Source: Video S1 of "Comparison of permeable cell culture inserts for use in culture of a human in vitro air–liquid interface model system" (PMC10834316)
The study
The authors grow primary human nasal epithelial cells on permeable 12-well culture inserts (polyester membrane, 0.4 µm pores) from two manufacturers, Corning Transwell and CELLTREAT, and compare the inserts and the cultures.

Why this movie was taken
It is one of two representative time-lapse movies, one per insert brand, of cells from one healthy adult male donor after seeding. The caption does not say which brand this one shows, so the brand is unsure. Inserts were coated with human type IV collagen and seeded with 330,000 cells each. Imaging is transmitted light with a 10× air objective, in a chamber at 37°C and 5% CO2. There is no fluorescent marker; grey levels show only cell outlines and focus. Single panel, one fixed position, no printed clock or scale bar. Images were taken every 30 min for 10 h, starting 1 h after seeding (21 frames).

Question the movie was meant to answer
Do the seeded cells attach to the insert membrane, and if so, over what time?

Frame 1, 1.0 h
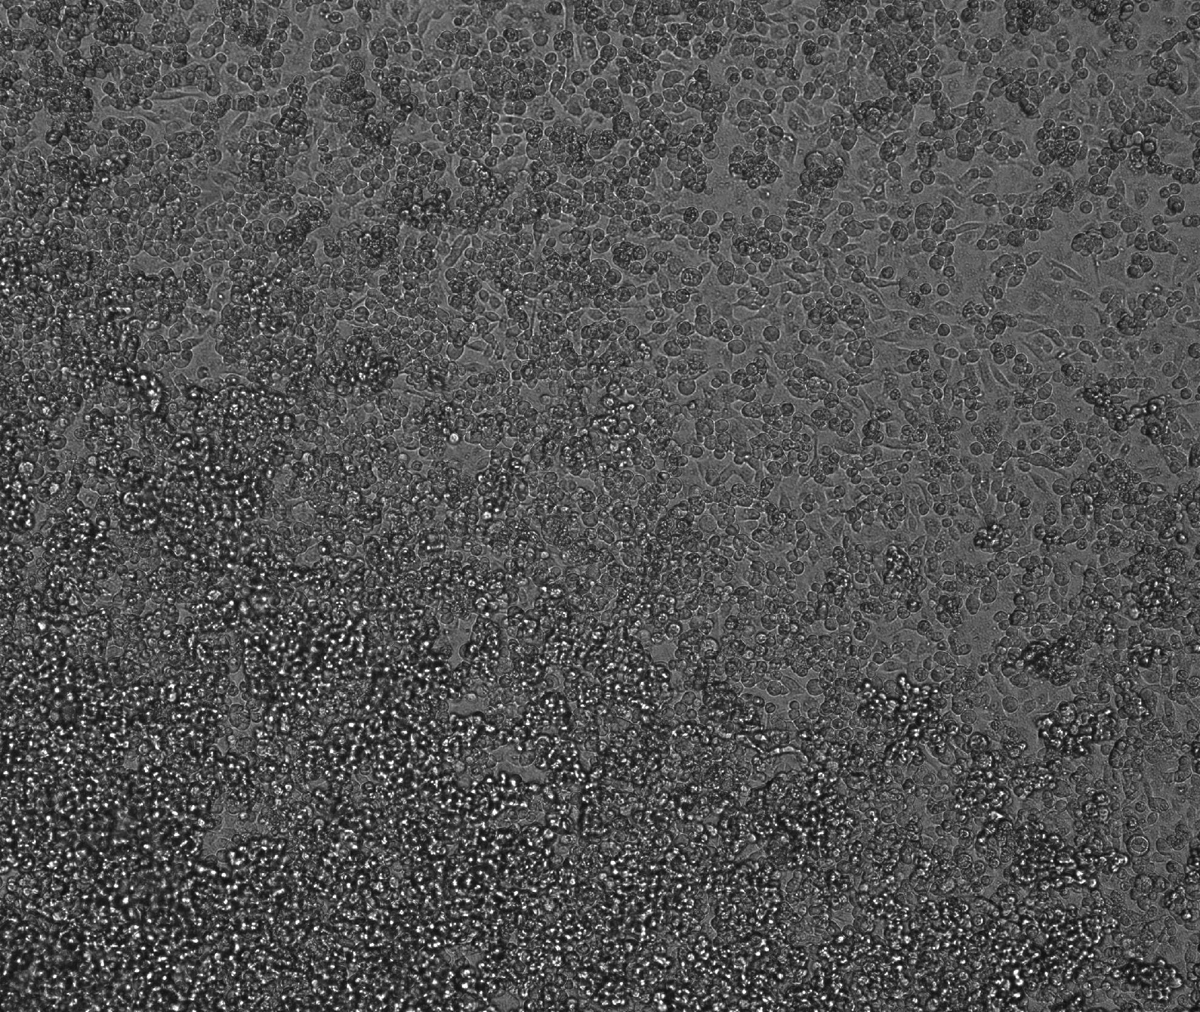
These are primary human nasal epithelial cells, probably mostly basal-type progenitors after expansion, settling on a porous polyester membrane coated with type IV collagen, a basement-membrane protein. In other epithelial cells, integrins such as α1β1 and α2β1 bind this collagen and recruit adhesion proteins that link to actin. Arp2/3-driven lamellipodia then flatten the cell, and neighbours join through E-cadherin. A confluent sheet is the starting point for air–liquid interface culture, in which basal cells give rise to ciliated and secretory cells. The movie asks whether, and how fast, the first step happens: attachment to the membrane.

At 1 h attachment has already begun but is very uneven. In the sparser region, some cells have become thin, pale spindles or polygons lying flat between neighbours, so they have probably anchored and started to spread. Many others there are still round, singly or in small clusters. In the densest region, cells are heaped in strongly refractile clumps, rounded and partly above the focal plane, so many probably rest on other cells rather than on collagen. Small gaps of bare membrane remain even among the heaps, so uneven settling, not only lack of space, explains the piling. Round shape alone cannot separate loosely attached, unattached and dead cells; later movement and spreading should help.

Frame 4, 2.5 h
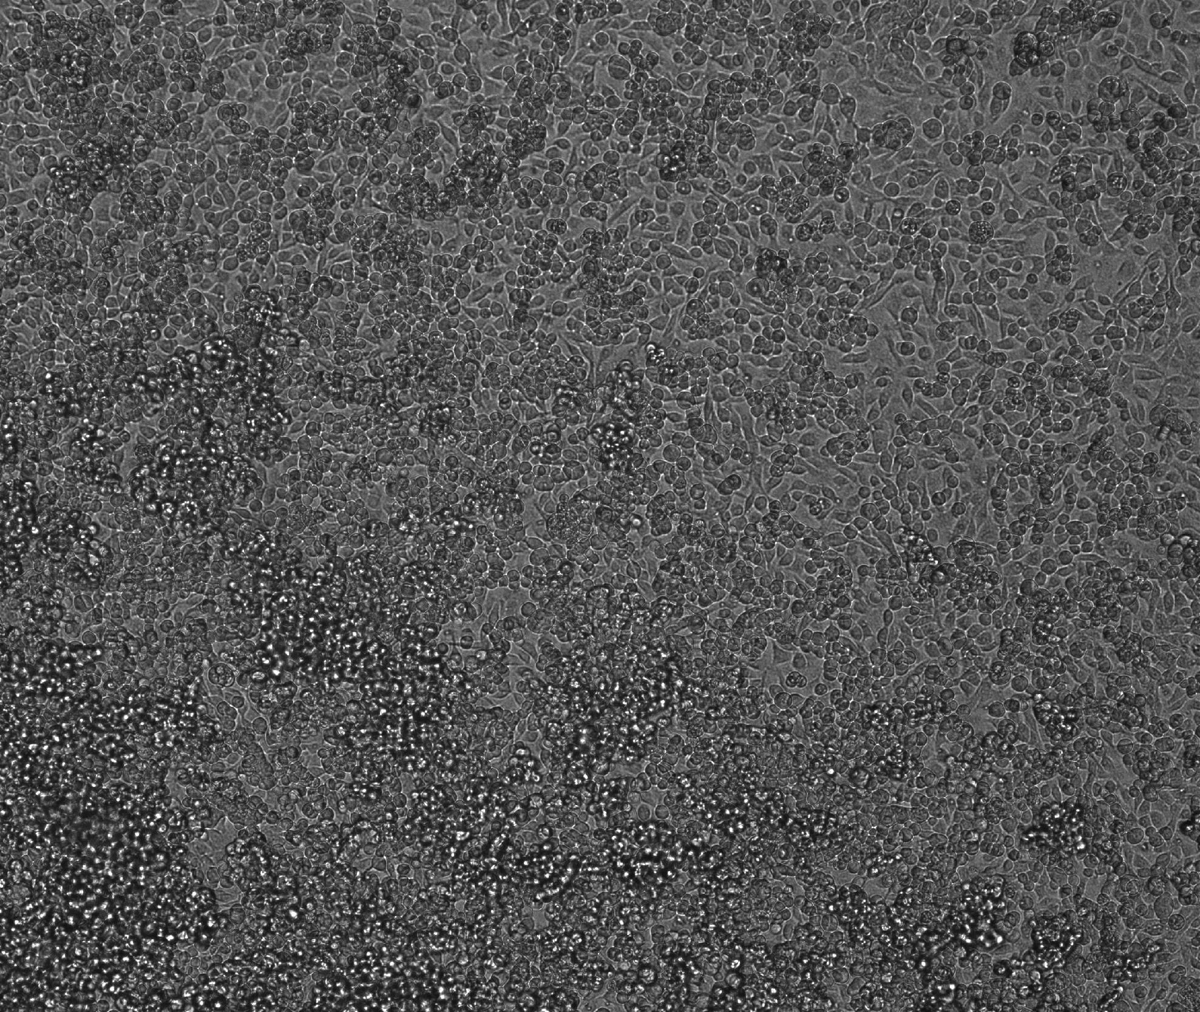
More cells are now gripping the collagen and flattening, and the spread layer is extending toward the heaped region. In the sparser region, many cells are angular, teardrop or spindle shaped and fill more of the former open membrane, though plenty of round cells remain. This fits integrin anchorage followed by actin-driven spreading; cells arriving from the heaps could also help fill the space.

The heaps have broken into smaller, separate clumps, exposing a layer of cells in focus and patches of membrane between them. The clumps change outline and position from one half hour to the next, so the upper cells are not firmly fixed. Cells below may be crawling and carrying them, cell–cell adhesion may be gathering them, or medium currents may be shifting them. Some upper cells have probably reached free collagen, but individual cells cannot be followed at this interval. The densest area remains piled and refractile, so attachment there lags.

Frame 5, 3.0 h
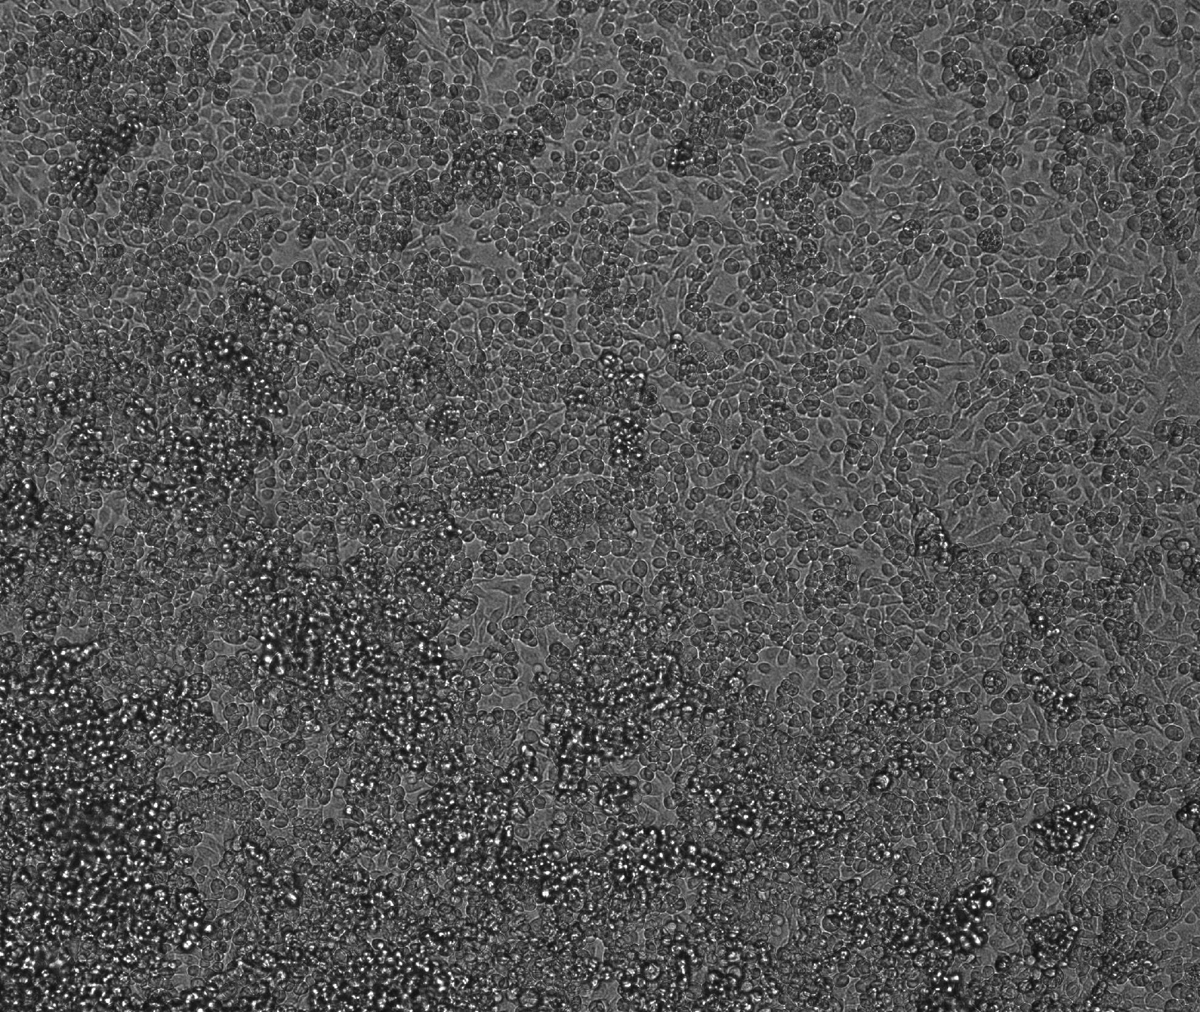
The cells keep spreading on the collagen as the heaps over them thin, and the clearings between heaps are floors of flattening cells rather than simply gaps. Several clearings have opened or widened even in the densely seeded region. Inside them, faint edges mark broad, flat cells with angular margins, and round cells sit on or between them. Integrin anchorage and thin actin-driven lamellipodia would produce such pale, flat areas, though some bare membrane may remain. Upper cells could be leaving the heap margins to reach this collagen, or weakly anchored cells could be drawn into clumps by E-cadherin contacts and actomyosin tension; single cells cannot be followed well enough to choose.

The heaps stay in roughly the same places while their outlines and internal arrangement change. That weakens the idea that medium currents move them and favours local rearrangement, with the heaps held at their base by attached cells. Net gain in this half hour is modest: the heaped area falls by only about an eighth, and the densest heap is still piled and refractile.

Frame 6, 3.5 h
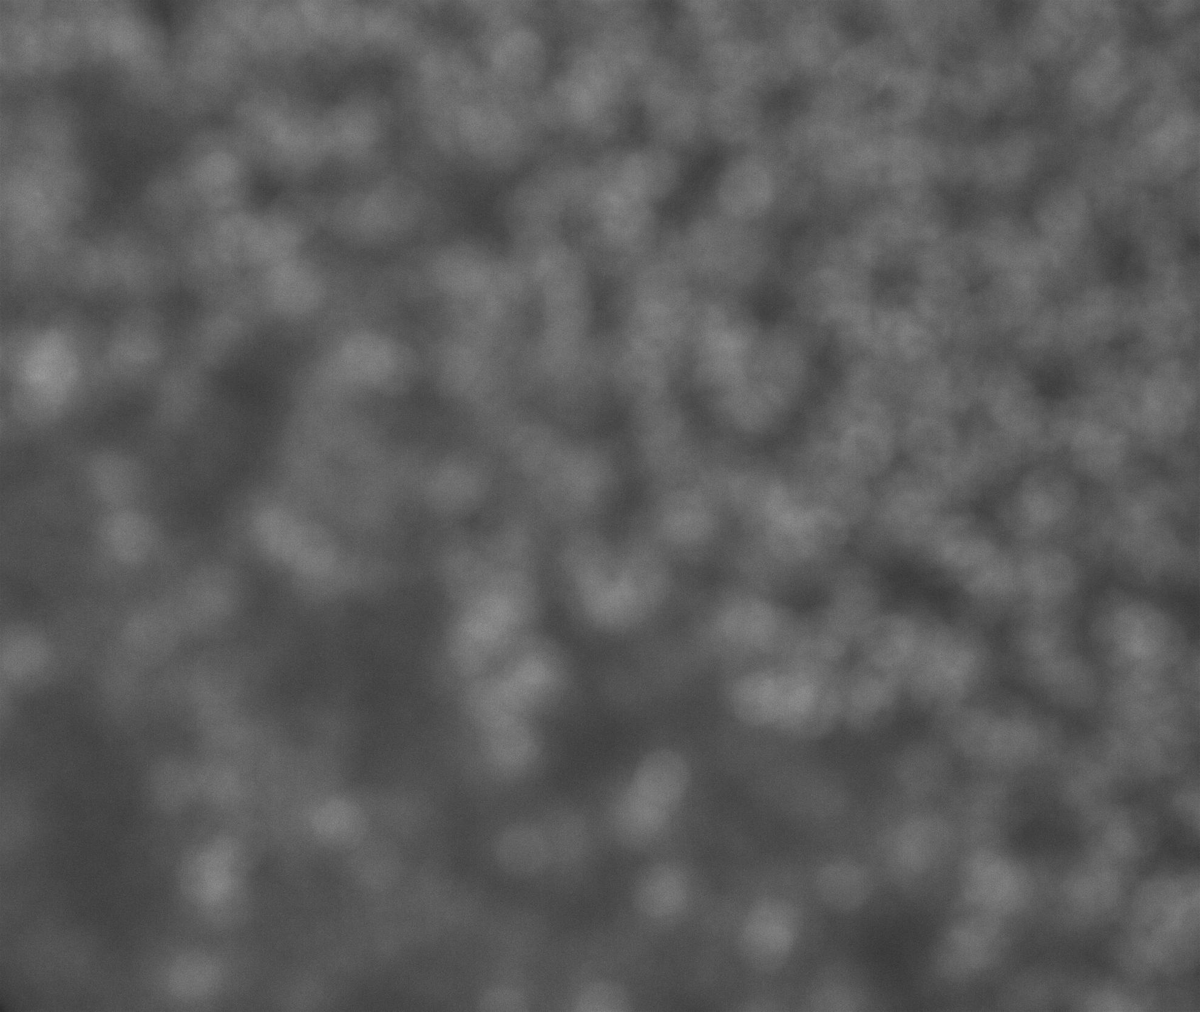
The heaps and the clearings between them appear to have stayed largely in place over this half hour, but whether more cells attached or spread cannot be judged. The whole field is out of focus, which wipes out cell outlines and would be a mistake to read as cells rounding, lifting off or dying.

Only the coarse pattern of cell density survives. Broad dark patches lie roughly where several thick heaps were at 3.0 h, probably because piled cells scatter more light. Many brighter patches match the earlier clearings, including those within the densely seeded region, while the sparser region keeps a finer, more even texture. This rough match argues against wholesale detachment or sweeping of the heaps by medium, and fits clumps held at their base by attached cells. Small rearrangements, tightening of clumps and new lamellipodia would all be invisible here, so the contest between cohesion and spreading must wait for a focused frame.

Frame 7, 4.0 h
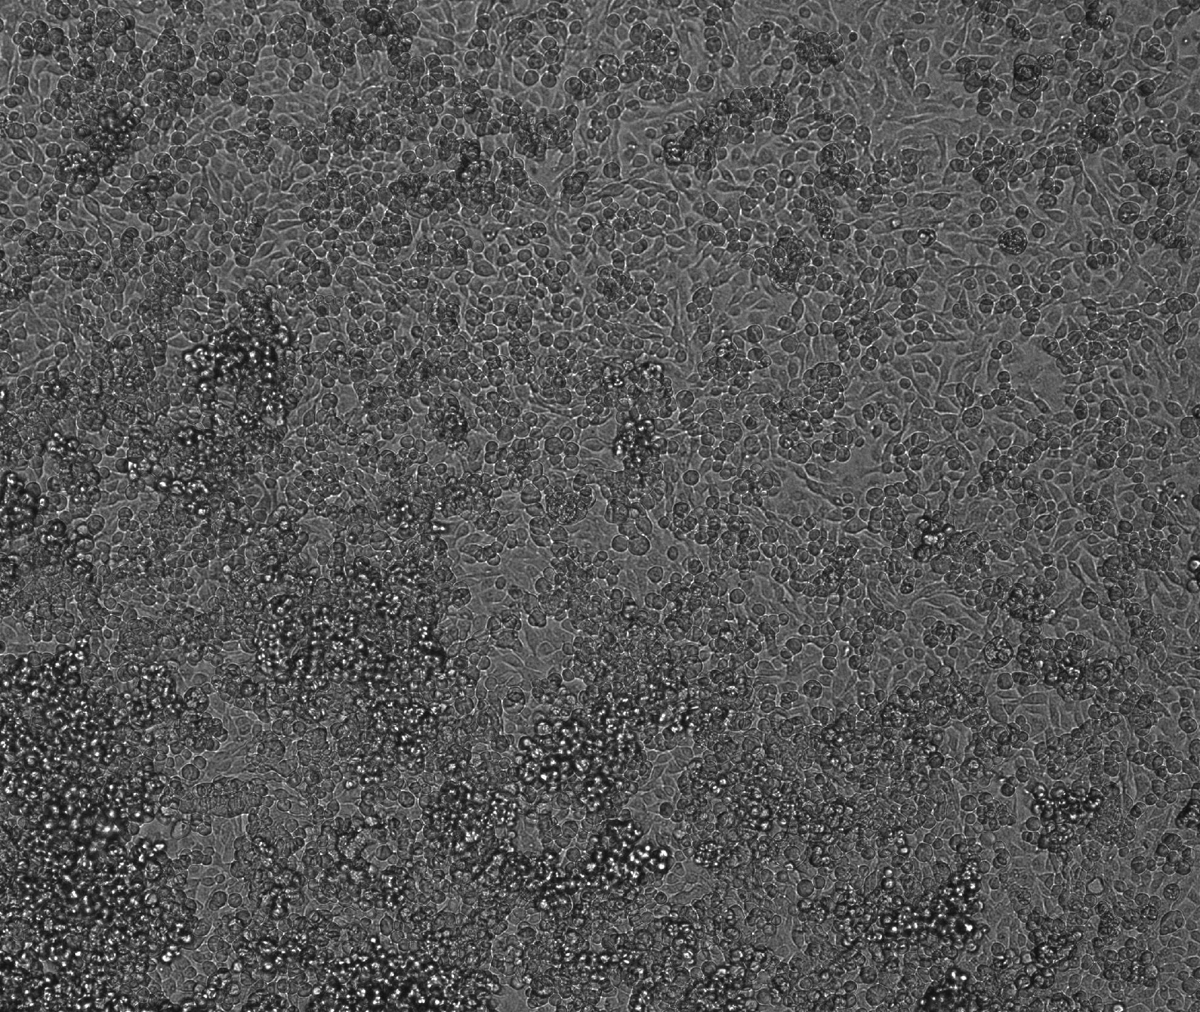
With the cells back in focus, many are thinly spread on the collagen, and the flat-celled clearings between the heaps have grown. Inside them, faint edges outline broad, very flat cells, while spindle-shaped and polygonal neighbours meet along shared borders, as expected when actin-driven lamellipodia extend until cells touch. The heaps now cover about a third less area than at 3.0 h. Some of their cells have probably reached collagen, although tightening of clumps could also shrink them. Cohesion may be gathering the rounder cells, which persist in clusters among and apparently over the flat ones.

The main heaps lie roughly where the dark patches were at 3.5 h, supporting the view that they are held at their base and that the blur was not mass detachment. The densest region remains piled and refractile. Its upper cells may lack free collagen, but some could be dead or unable to attach. The blurred frame between hides how this loss was divided between the two half hours.

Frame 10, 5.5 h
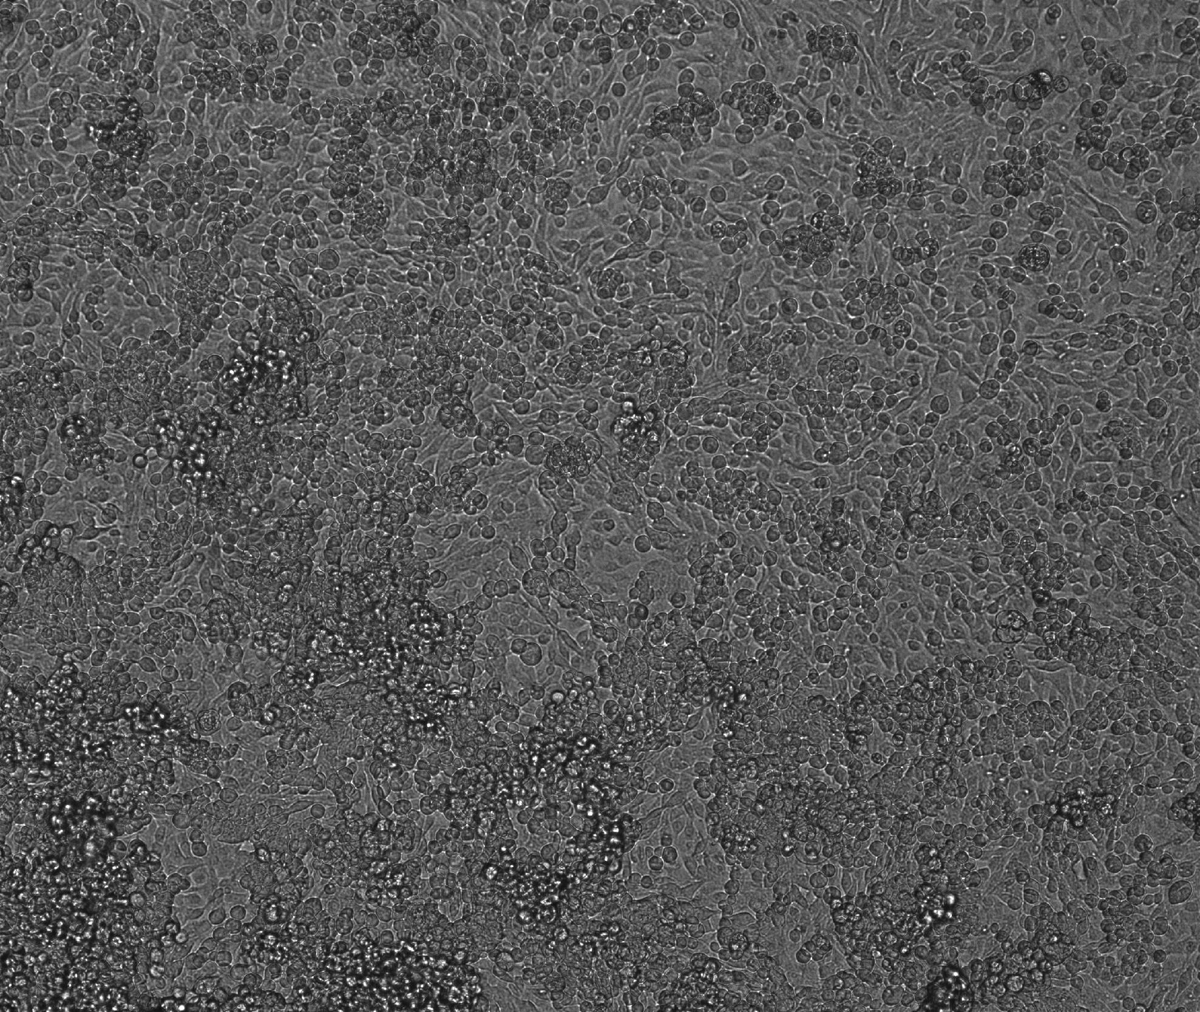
The attached cells are now forming a connected, moving layer, and the heaps on top of it are shrinking step by step. In the open areas, flat cells have broadened and lie edge to edge, and many elongated neighbours now run side by side in streams. This probably reflects crawling cells that align as space runs short, with actin protrusion and E-cadherin contacts acting together.

The thick heaps lose refractile area from one half hour to the next. One in the sparser part breaks into two compact clumps by 5.0 h, and the densest region thins and is invaded by flat-celled patches. Upper cells probably reach collagen at the heap margins or squeeze into the layer below, though tightening, or cells shifting within the focal depth, could also shrink a heap.

Many round cells remain, often clustered over the flat layer. They seem to be carried or gathered there rather than spreading, so attachment is advanced but incomplete, and some may be non-viable.

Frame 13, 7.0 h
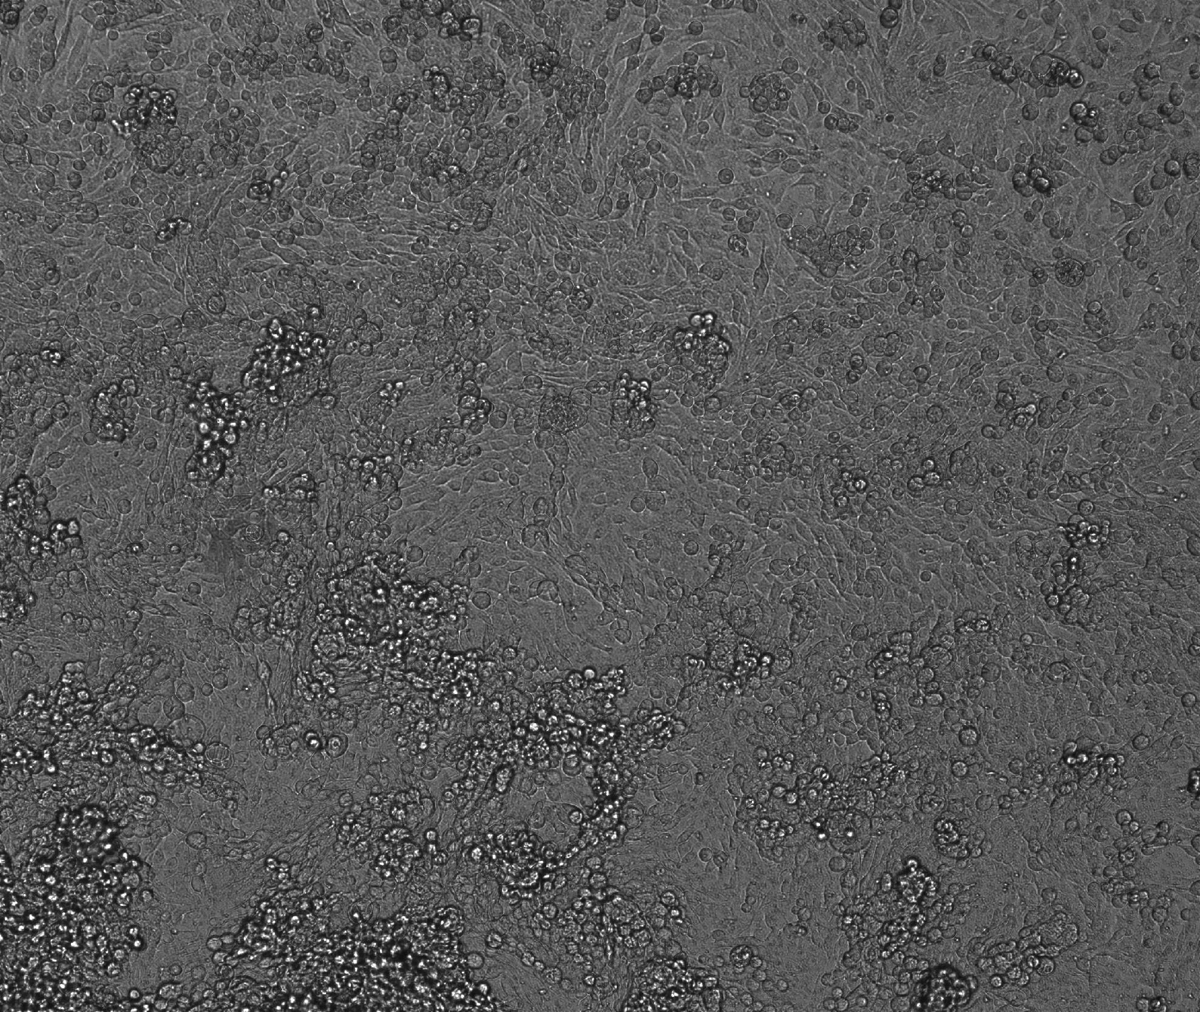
The attached cells are closing into a nearly continuous sheet, and that sheet is beginning to move as one, carrying the cells that rest on it. From 5.5 to 6.5 h flat areas widen between the heaps and spindle-shaped cells align in longer streams, probably by actin-driven crawling and contact guidance from crowded neighbours. Heaps keep thinning at similar focus, and some loosely scattered round cells gather into clusters or short chains, probably through cadherin contacts. Sheet and clumps shift together by roughly half to nearly one round-cell diameter each half hour, broadly away from the densest region, while fine marks on the membrane stay put. The cells are therefore moving over their support, as expected of crawling cells coupled through their junctions, although pulling from cells outside the field could contribute.

At 7.0 h far fewer single round cells stand out and the large heaps look strongly refractile again, but this abrupt step comes with focus moving to a higher plane. It should not be read as sudden spreading or regrowth of heaps. The remaining piled cells may lack free collagen or be non-viable.

